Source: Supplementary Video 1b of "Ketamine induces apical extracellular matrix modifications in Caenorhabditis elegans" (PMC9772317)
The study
The author grows C. elegans on plates containing ketamine and examines development, the vulva, neuron positions and the cuticle, the collagen-rich matrix covering the body.

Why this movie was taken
To record the movement of rol-6(e187) cuticle collagen mutants given ketamine; a companion movie shows the same mutant given vehicle (M9 buffer). Untreated rol-6 mutants are known as rollers: their cuticle is helically twisted and they rotate around their long axis, whereas wild-type worms move in a sinusoidal wave. In the study's ketamine treatment, synchronised L1 larvae are grown at 25 °C on bacteria-seeded agar with 2.5 mM ketamine. The view is a single panel of several worms on a plate surface, in transmitted light with no fluorescent marker. Worm age, frame interval and scale are not given.

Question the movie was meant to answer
How do rol-6 mutants move on the plate when treated with ketamine?

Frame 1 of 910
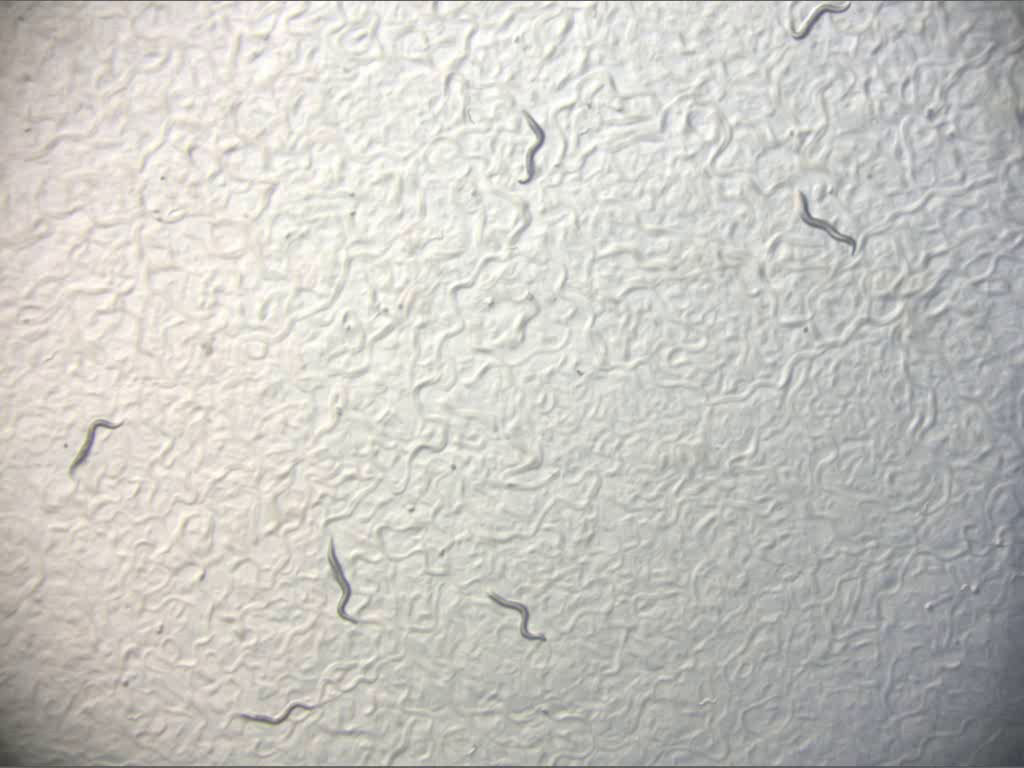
Seven large C. elegans, probably rol-6(e187) mutants raised on ketamine, lie on an agar plate, and the movie asks how their bodies turn muscle contraction into travel. In a wild-type worm lying on its side, motor neurons make dorsal and ventral body-wall muscles contract alternately. The muscles pull through the epidermis on the cuticle, a springy collagen coat that works against internal pressure, so bends travel along the body and push the worm forward. ROL-6 is one of the cuticle collagens, built into the coat from the second larval stage to the adult (PMC11304992). In untreated mutants the helical twist of cuticle and body turns bending into rotation about the long axis, typically driving the animal in circles. Ketamine, best known as an NMDA-receptor blocker in mammals, could alter this by changing the matrix, the neural drive, or both.

At this moment the worms hold uneven postures: several combine a fairly straight stretch with a sharp bend near one end, while others carry shallow S-shaped curves. The muscles are therefore not uniformly slack or contracted, but one frame cannot show rotation or paralysis. Several far smaller, thin larvae share the surface, probably young progeny, so the large worms are probably adults. The surface, probably a bacterial lawn, is crowded with wavy, partly looping tracks. On the companion plate, probably the vehicle control, worms lie in C-shapes and rings among many closed circular tracks. The history written on this lawn therefore already looks more like wave-like crawling than circling, though no track can be assigned to an individual.

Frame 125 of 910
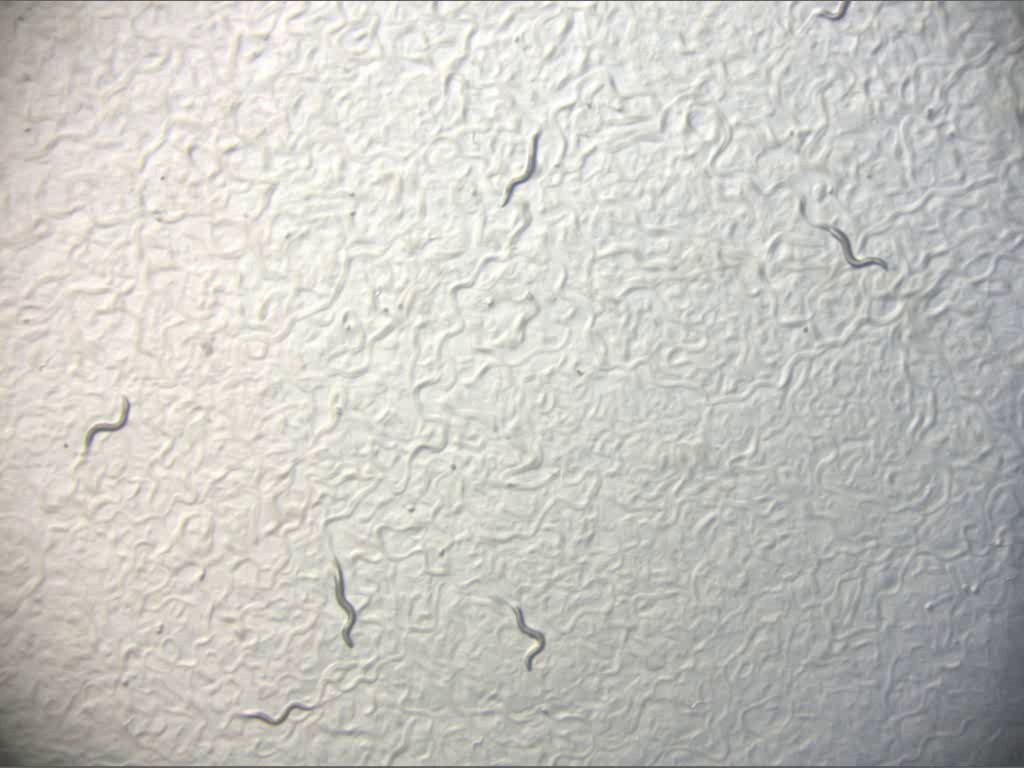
The ketamine-raised mutants are turning muscle contraction into travel, so neither muscles nor motor circuit is paralysed. Against a stationary agar pattern, five worms shift by roughly a fifth to a third of a body length in differing directions and the worm at the top edge slides partly out of view, while the lowest worm keeps its trunk in place and changes little except at its ends.

Several movers leave a fresh groove behind the trailing end, continuous with the body's earlier position, so the body follows the path cut by its leading end. The bends have also re-formed: the left-hand worm has exchanged one sharp hook for an S, as its upper end steers and the rest of the body is drawn through the same curve. This is what alternating dorsal and ventral contraction, started near the head and passed backward, would produce, probably by pushing the body against the groove walls.

No worm has closed a circle or bent into a C. Body rotation cannot be resolved at this scale, so reduced rolling is possible, not shown.

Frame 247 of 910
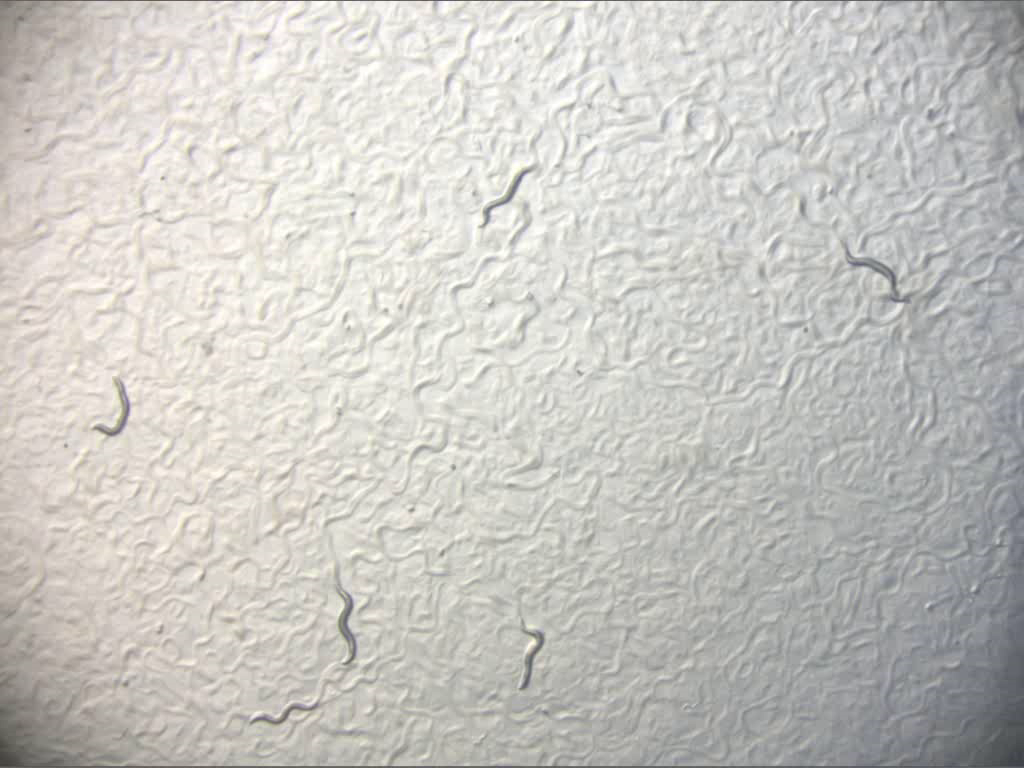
The worms keep crawling, and the bends do the work of propulsion. In the lower-right worm the main bend stays almost fixed on the agar while the body slides through it, so relative to the animal the bend has moved toward the tail. That fits a backward-travelling contraction wave pressing on groove walls, and suggests little slip. Five worms advance by about a sixth to a third of a body length. The lowest worm swings and withdraws one end while its trunk stays put, so it probes without travelling, and the one at the top edge has left view.

The left worm has swapped its S for a deep one-sided curve while its upper end leads, whereas the lower central worm now carries several alternating bends and leaves a fine groove behind its trailing end. Posture therefore still differs between animals.

These paths remain short and fairly direct, with no circle closed. That neither shows nor excludes rotation about the long axis, or a ketamine effect on it.

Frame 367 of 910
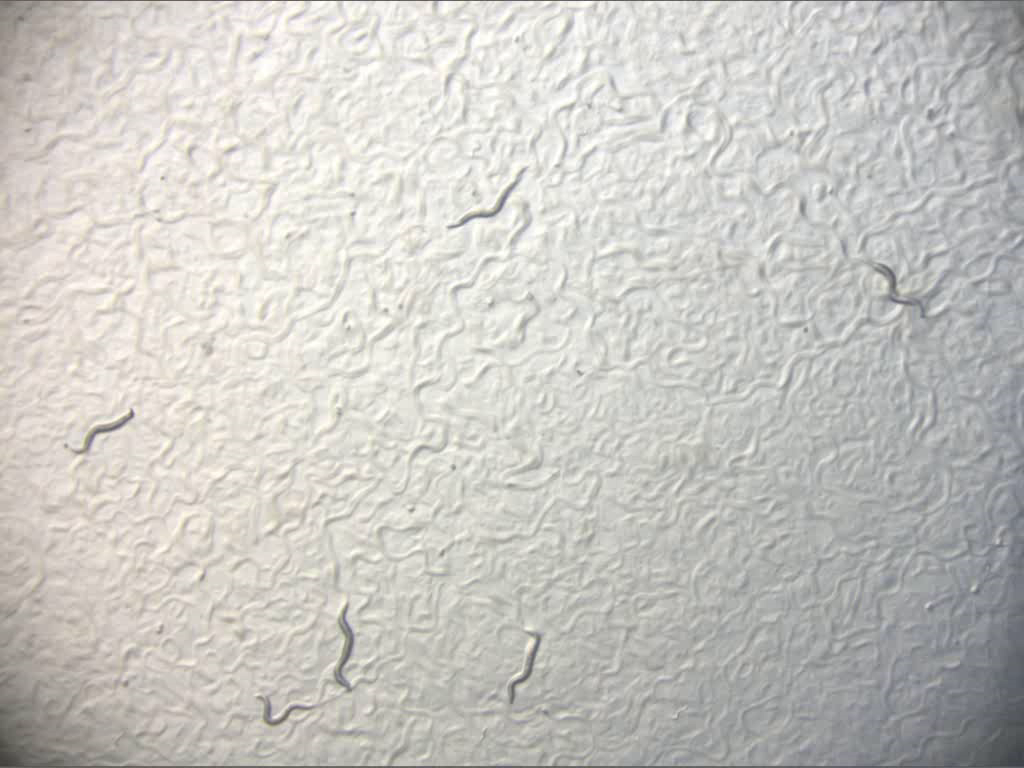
The left worm has probably reversed. Its upper end led over the previous interval, but now its lower end moves out past its old position while the upper end is drawn down, and the thin end now in front looks like a tail. In other work, reversals occur when command interneurons such as AVA drive the A-type motor neurons, sending the bending wave from tail to head. Worms on food reverse spontaneously, so this need not be a ketamine effect.

Four others continue onward by roughly a quarter to half a body length. In the worm at lower right, the trailing end slips around a sharp bend that stays fixed on the agar, again fitting low-slip propulsion. The lowest worm curls its free end into a hook while the rest of its body barely moves, so it is bending actively without net travel.

No circle has closed, and axial rotation remains unresolved.

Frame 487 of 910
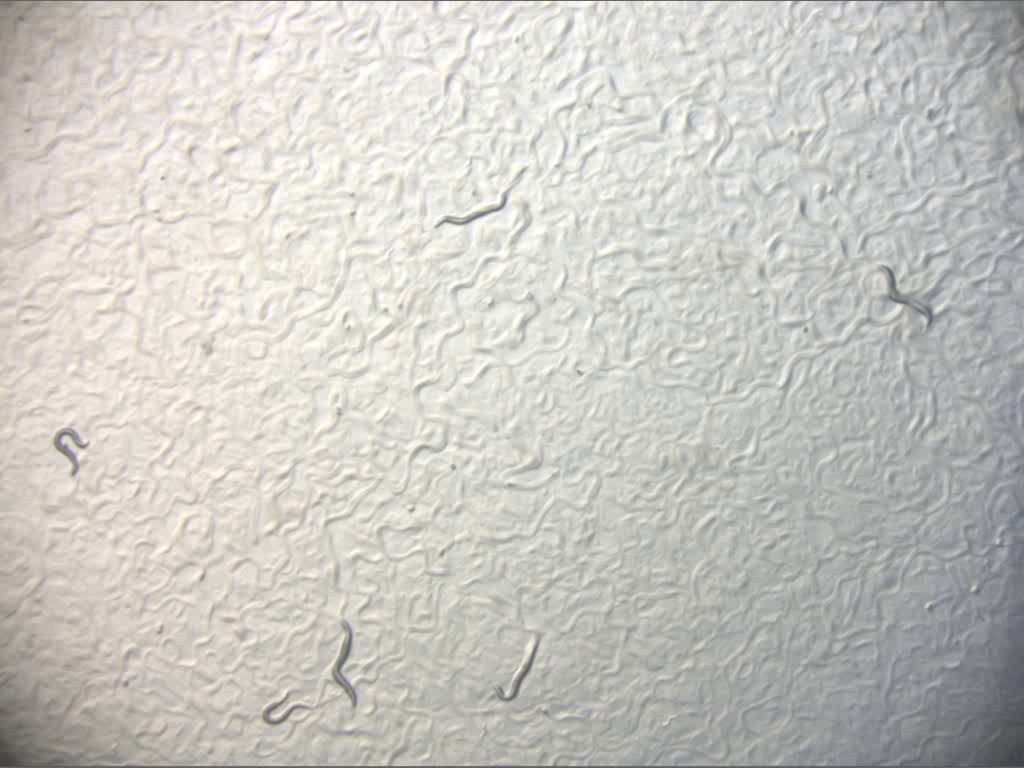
The worms are now mostly reorienting, with less travel. The left worm keeps backing: its thin, tail-like lower end still leads, curls round, and draws the body after it into a deep hairpin, so that its whole upper half has been pulled out of the old groove. Such a bend needs strong, sustained contraction on one side. In other work, reversals often end in an omega turn, which is started by a head swing and ends with forward crawling (PMC5030097). This hairpin is different if the leading end is indeed the tail, because it forms during the reversal at the tail end. It is better read as a deeply curved reversal, although neither end can be identified with certainty.

The lowest worm first lifts its free end away from the trunk, draws it back, and then curls it tightly toward its own body while the rest stays in place, so its muscles bend strongly without yet propelling it. The lower-right worm hooks its lower tip but hardly advances. The upper central, right and lower central worms creep onward by about a fifth of a body length or less, the last again sliding through a bend fixed on the agar.

Deep bending therefore survives ketamine here. These curls are body bends, not completed circular paths, and do not establish axial rolling.

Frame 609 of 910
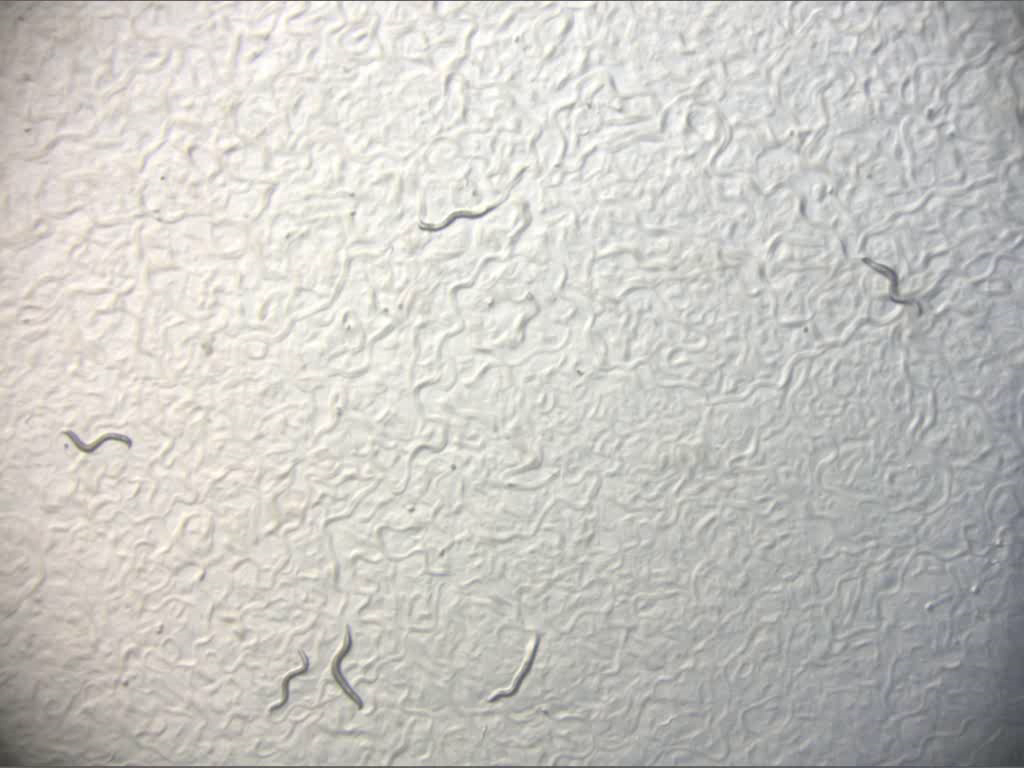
The left worm has switched direction and left its hairpin. The short arm, which had been the trailing end, now leads by about half a body length onto a new heading, while the thin, tail-like end is drawn back up and around the bend it had just backed through. Because the body retraces the hairpin, this is a reversal followed by renewed forward crawling, with the deep bend supplying the change of heading, and not a classical omega turn. In other work, forward crawling engages AVB and the B-type motor neurons (PMC5780044), so that switch is probable here.

The lowest worm has made the more omega-like turn. Its curled end kept going, passed alongside its own trunk and out in nearly the opposite direction, and the body followed through the U, leaving it roughly half a body length away in a shallow S. The curl therefore served reorientation and was not a fixed posture or loss of drive.

The right worm has probably reversed: both its ends shift back by about a fifth of a body length along its earlier route. The upper central worm advances by about a quarter, while the lower central and lower-right worms mostly reshape their bends. Turning and both directions of travel thus persist on ketamine, but axial rotation remains unresolved.

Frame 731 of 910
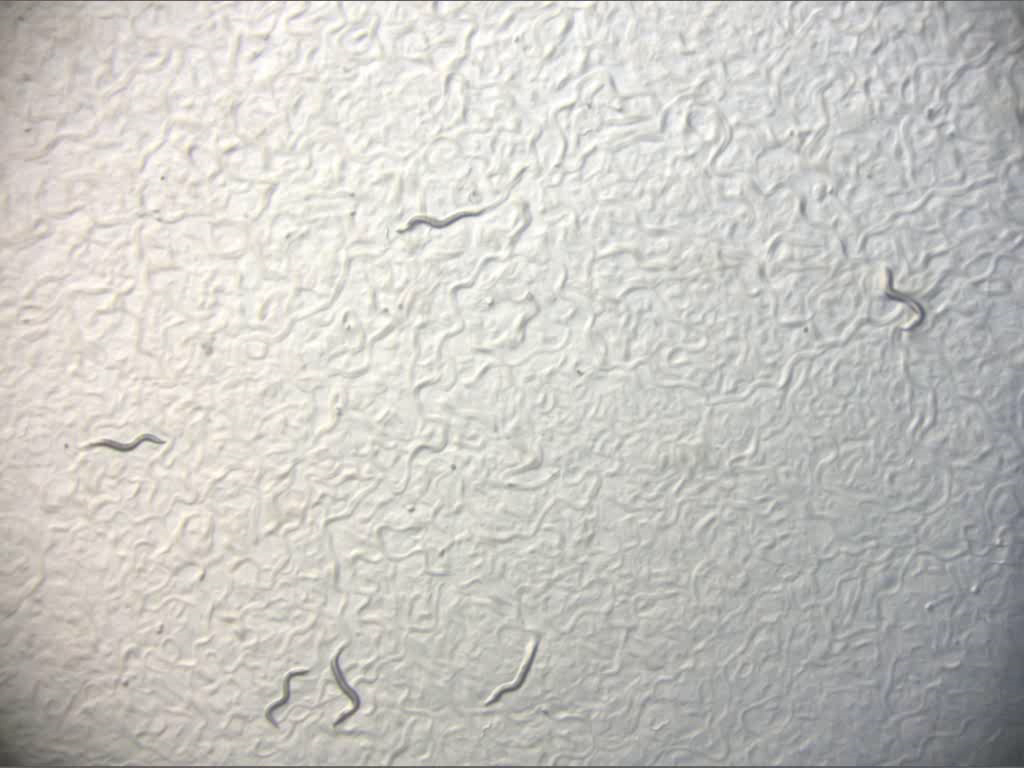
The left worm has settled into a forward run after its turn, moving about a third of a body length along the same heading with its thin, tail-like end trailing. Its earlier crest and trough hold almost the same places along the agar while the body passes through them, flattening by up to about one body width, and a new trough and crest have been added at the leading end. So the head makes each bend, the body inherits it, and slip is small, with only some sideways relaxation toward the tail.

The right worm has resumed forward crawling and, with the lower central worm, slides through earlier bends while its leading end turns sharply to a new heading. Head steering probably sets each new bend, which the body then follows. The lowest worm does the opposite: its upper end withdraws and its lower end is pushed out, by nearly a fifth of a body length, so it is probably backing. The upper central worm advances by about a sixth of a body length, and the lower-right worm barely moves apart from its lower tip.

The left worm's run, with bends alternating to both sides, is a wave-like gait and unlike circling. Axial rotation cannot be seen directly, and a ketamine effect depends on comparison with vehicle-treated mutants.

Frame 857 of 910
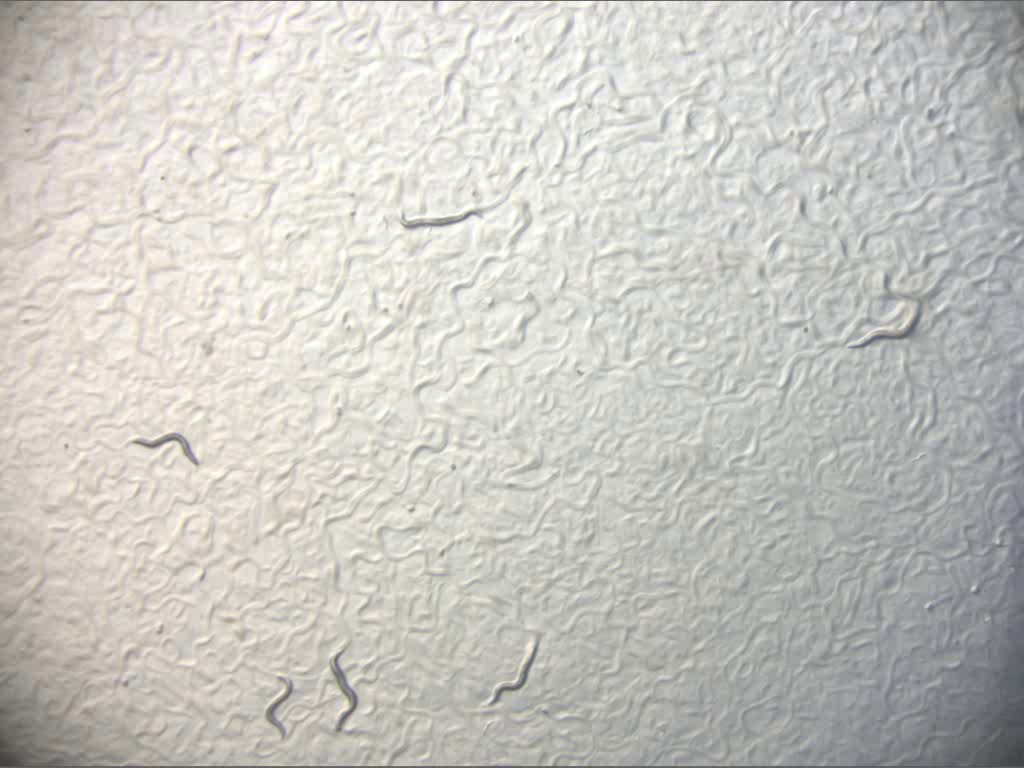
The worms' steering is more evident than steady running. The left worm slides its thin, tail-like end forward by about half a body length while its front swings sharply to a new heading. Its older crest and trough again stay almost in place on the agar and even slip slightly backward, as the front adds another trough and crest. The bends therefore move tailward through the animal at nearly its crawling speed, as expected for a wave pushing on a groove. The right worm continues its turn: its hooked leading end extends over half a body length along the new heading, and the body follows through the bend.

The upper central worm flattens its alternating bends and hooks its leading end without net gain, so wave propagation has probably paused while head bending continues. The lowest worm shuttles: it backs, then swings its upper end far to one side as it moves forward, then draws back again, ending with little net travel. The lower central worm pushes forward briefly and withdraws, and the lower-right worm only works its lower tip.

No worm has closed a circular path. On the companion plate, probably vehicle-treated rol-6, one worm takes about 700 frames to go nearly once round a ring little more than half a body length across, so such tight circling would be apparent here. Its absence fits loss of the circling gait, while rotation about the long axis is still not seen directly.

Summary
Presumably ketamine-raised rol-6 worms travel when body-wall muscles bend a pressurised, collagen-covered body against the agar. Times are frame numbers because the frame interval is unknown. By frame 125, six of seven large worms had moved, and one left view by 247; several small larvae share the plate. Bodies slide through bends that stay almost fixed on the agar, in the lower-right worm around 247-367 and the left worm from 609 to 857, fitting backward-travelling waves with little slip.

The left worm backed from about 270 to 500, its tail-like end drawing the body into a hairpin, then crawled out forward on a new heading and turned again by 857. The lowest worm made a deep U-turn led by one end between about 450 and 570, then backed and shuttled with little net travel. The right worm probably reversed between about 490 and 610, then resumed and took a new heading. The lower-right worm kept almost the same place from 487 to 857, moving mainly its lower tip. Reversal and turning remained available, but activity differed between individuals.

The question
The treated worms crawl mostly with alternating bends, like non-rolling worms, and none circles. The companion file, which should be the vehicle control, differs strikingly: most worms lie in C-shapes or rings and follow closed circular tracks. In eight sampled frames per movie, only about 2% of 48 measured postures here curve through more than 150 degrees from end to end, against about 61% of 157 there; median end-to-end distance is 0.78 of body length here and 0.44 there. These are repeated postures, not independent animals, and overlapping worms make the control figures approximate. A control worm goes nearly once round a small ring in about 700 frames, so tight circling would have shown here too.

The movie pair therefore supports a marked loss of the circling gait on the ketamine plate. Rotation about the long axis, the defining roller trait, is still not resolved, and nothing here shows whether the cuticle itself changed. One plate per condition, differing worm numbers and an inferred file identity also limit the causal claim. The other two files, probably rol-9 vehicle and ketamine, show the same contrast, but some worms in the latter still coil; this supports the file order.

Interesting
1. Loss of circling could mean that ketamine suppresses the cuticle twist, or that it changes neural drive so that a twisted body still makes flat waves. Growth stage matters too, since many rollers begin to roll only late in larval life or as adults (PMC11304992), though the large worms here look as long as those on the control plate. I favour reduced twist, with moderate confidence, because the bends stay in the plane of the plate and are followed along the body. Imaging the angle of cuticle ridges and the ventral nerve cord, and testing short adult exposure against larval exposure, would separate these.

2. The left worm's hairpin formed while it backed, whereas the lowest worm's was led by the end that then crawled away. This suggests two ways of reorienting survive, a curved reversal and an omega-like turn. I am moderately sure, since heads are inferred from direction and taper. Head markers with calcium imaging of AVA and AVB, with and without ketamine, would test it.

3. The lower-right worm keeps its trunk in place from 487 to 857 while its tip changes shape. It could be dwelling and feeding, resting near a moult, or partly impaired. The pause is clear, its cause unknown. Pharyngeal pumping counts, staging and off-food controls would separate these.

